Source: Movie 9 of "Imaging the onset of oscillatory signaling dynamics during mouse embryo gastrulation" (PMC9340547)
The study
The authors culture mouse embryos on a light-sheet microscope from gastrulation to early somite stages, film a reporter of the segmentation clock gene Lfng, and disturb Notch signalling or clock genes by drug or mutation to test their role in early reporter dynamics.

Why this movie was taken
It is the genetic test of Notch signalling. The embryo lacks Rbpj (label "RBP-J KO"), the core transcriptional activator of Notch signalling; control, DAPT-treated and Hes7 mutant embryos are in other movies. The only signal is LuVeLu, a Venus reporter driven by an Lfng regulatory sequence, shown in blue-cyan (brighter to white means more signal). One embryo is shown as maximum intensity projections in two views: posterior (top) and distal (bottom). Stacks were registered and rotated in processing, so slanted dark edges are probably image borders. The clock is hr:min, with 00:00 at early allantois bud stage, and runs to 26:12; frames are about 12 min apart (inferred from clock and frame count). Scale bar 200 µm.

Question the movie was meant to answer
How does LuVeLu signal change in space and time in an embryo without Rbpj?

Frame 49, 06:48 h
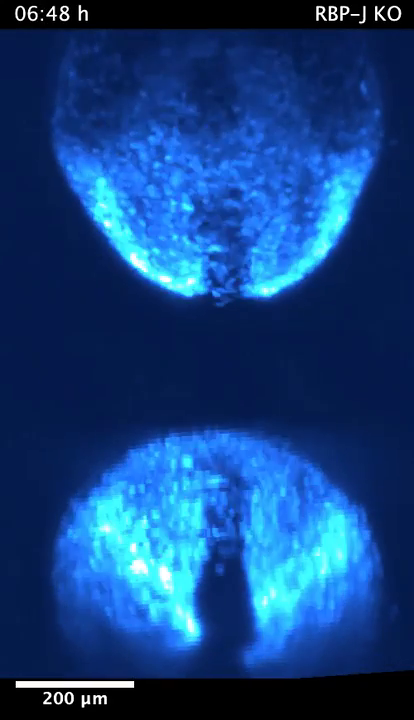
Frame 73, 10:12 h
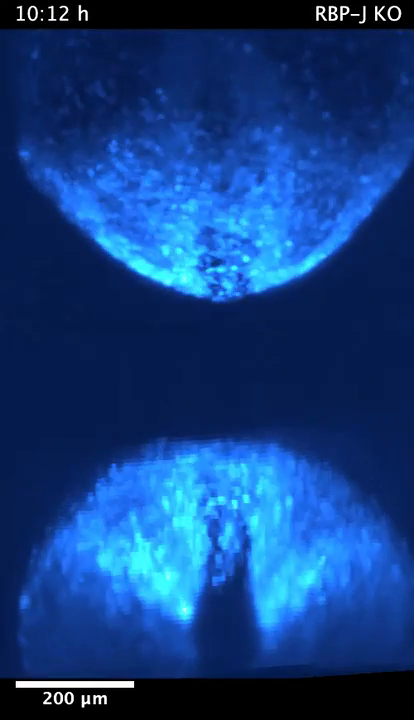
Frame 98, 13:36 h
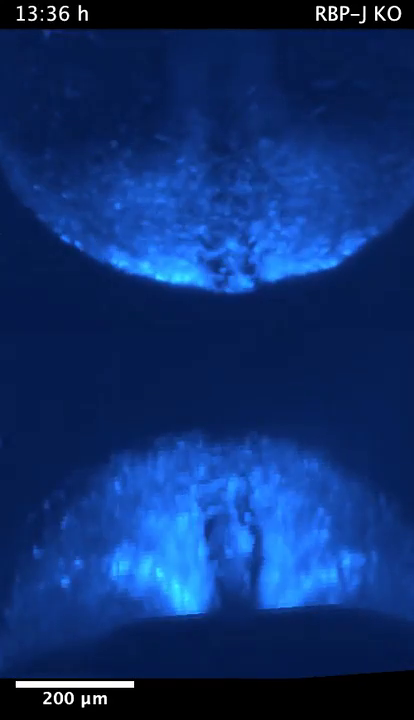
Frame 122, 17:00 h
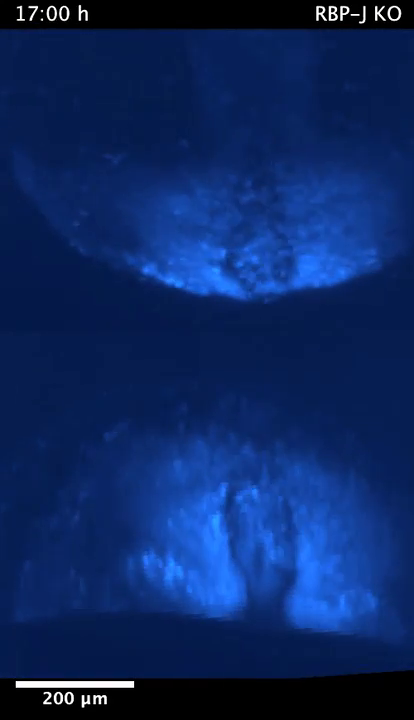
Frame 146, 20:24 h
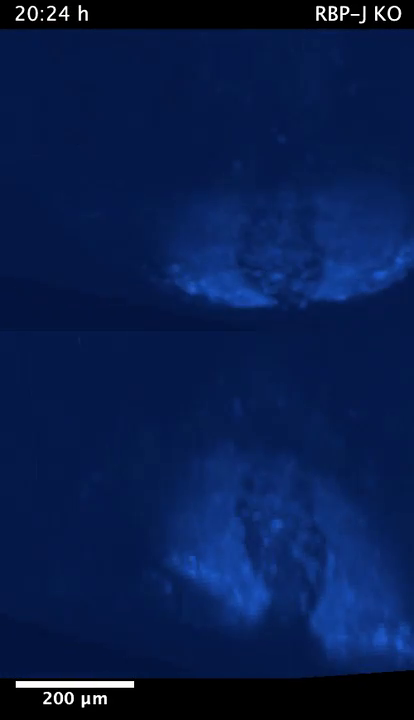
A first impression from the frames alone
Rhythm shrinks from real rises to shoulders: desynchrony or weaker single-cell pulses?. Rises are clearest at 07:12-10:24, then only slow the fall and nearly vanish by 17:00. Loss of coupling would let cells drift apart while each still pulses strongly; loss of drive would weaken every cell. Tissue averages cannot separate these, and the answer decides whether canonical Notch acts here as coupling or as amplitude control. The last approximate interval (14:24 to 17:00) is longer than the earlier ones, which may hint at slowing but is within the uncertainty.

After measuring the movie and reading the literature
Mutant clock beats sink into a collapsing baseline
In the one Rbpj-mutant embryo filmed, the early clock reporter keeps beating about every 2.1 hours until about 17 h, but the beats stop being real rises mainly because the overall signal collapses while the beats also weaken; the movie cannot tell drifting cells from weaker cells.

The mouse segmentation clock drives waves of Lfng expression through the mesoderm. In this Rbpj mutant the first reader saw beats shrink from real rises to shoulders, and asked whether cells drift apart or each cell weakens. That question cannot be answered here: it needs tracked single cells, and a simulation with blur, haze and cell movement shows that independent desynchrony and weaker cells give nearly the same patch measurements.

The observation holds, in one embryo on both flanks. True maxima occur near 6, 8.5 and 10.4 h, then almost none, although detrended beats continue near 12.6, 14.7 and 17 h with left and right in step. Saturation is over by then. Intervals stay mostly 2.0-2.2 h; one distal-view flank gives a longer last interval, the other a shorter one, so slowing is not supported.

Why do rises vanish? Mainly because the baseline collapses. Synthetic beats as weak as the mutant's late ones still make clear maxima on the control's baseline (2 of 2 flanks) but none on the mutant's own; beats kept at the earlier strength make only small maxima there. The mutant's baseline turns down by 0.13-0.16 per hour at 13.6 h, while the Movie 7 control is near flat.

The beats do also weaken, from 0.068 to 0.042 between 9.2 and 13.6 h. Whether this is special to the mutant is unclear. The fraction kept is 0.62, against 0.72 in the control and 0.59 under DAPT, and single flanks overlap. But from 8.2 h, or in small patches, the mutant loses more than the control, so equal fading cannot be claimed.

Several measurements count against a simple run-down of Notch drive. Amplitude drops sharply near 12 h while the mean barely moves, and non-mesoderm signal in the same embryo also falls. The Movie 5 control turns down at 12.6 h, and the paper's own control profile declines. Light damage, which the authors acknowledge, may contribute.

The paper already plots this fading in Fig. 3 and S6 and reports limited numbers of cycles in the mutant and loss of later cycles under DAPT. Earlier work found Lfng lost in older Rbpj mutants with Hes7 still varying and some NICD left (PMC2739441); in zebrafish Notch mutants amplitude and mean fall as variability rises (PMC5989725). Left as new is only the separation of baseline from amplitude in one embryo.

My inference, moderately held: mean reporter drive runs down over a rhythm of roughly unchanged period. The cause is untested.

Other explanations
A. Desynchrony, about 0.2 as the main cause of the amplitude loss.
- For: zebrafish cells are reported to lose synchrony over 5-8 cycles without Notch (PMC4654481); patch phase coherence in the mutant falls 0.58, 0.52, 0.34.
- Against, weak: control coherence falls as much (0.70, 0.61, 0.36); region-to-patch amplitude is flat in the mutant (0.60, 0.56, 0.57) and falls in the control (0.67, 0.54, 0.37). The simulation shows this does not exclude independent desynchrony.

B. Constant fractional rhythm on a non-oscillating floor, about 0.15.
- For: absolute amplitude follows mean intensity, intercept about 36 grey levels, r = 0.94.
- Against: non-mesoderm signal is not a constant floor (23 to 5); the drop near 12 h is sharper than the line.

C. Bleaching, growth away from focus, or light damage as the main cause of the falling baseline, about 0.1; likely contributor.
- For: non-mesoderm signal falls; authors state imaging altered axis elongation, probably by phototoxicity; the paper's own control profile in Fig. 3C also declines, and Movie 5 turns down at 12.6 h.
- Against: Movie 7 control is near flat at 13.6 h on 2 of 2 flanks, though it too falls at 18 h (-0.14 per h).

D. Saturation, duplicate frames, registration: not the cause in this window.

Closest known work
Nearest: PMC9340547 (source, opened): plots the same fading trace. Left as new here: only the separation of baseline from amplitude and a rough period, in one embryo.
PMC2739441 (Ferjentsik 2009, opened): Rbpj mutants at E8.5-9 lose Lfng mRNA in the PSM while Hes7 patterns still vary; weak NICD remains. Differs: fixed tissue, later stage. It warns that Rbpj mutants may not lack all Notch activity.
PMC4654481 (passages opened): zebrafish desynchrony in 5-8 cycles; modelling.
PMC5989725 (Keskin 2018, passages opened): zebrafish deltaC and deltaD mutants have lower clock amplitude and mean RNA and higher variability, so drive and coupling can fail together. Differs: fixed single-molecule counts.

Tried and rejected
Slowing of the last interval: not supported after detrending in the posterior view; one distal flank gives 2.6 h.
My earlier wording that the beats weaken 'as in controls': withdrawn, because it depends on the start time and patch size.
My earlier wording that both causes are needed: narrowed, because the swap onto the control baseline shows the weaker beats alone would still be real rises.
Patch amplitude and texture contrast as desynchrony tests: fail in simulation; Hes7 also gives 0.05-0.07 at 4 px, so part of the patch signal is noise.
Movie 3 as four controls: too crude.
Distal-view control amplitude: confounded by waves crossing a fixed region.

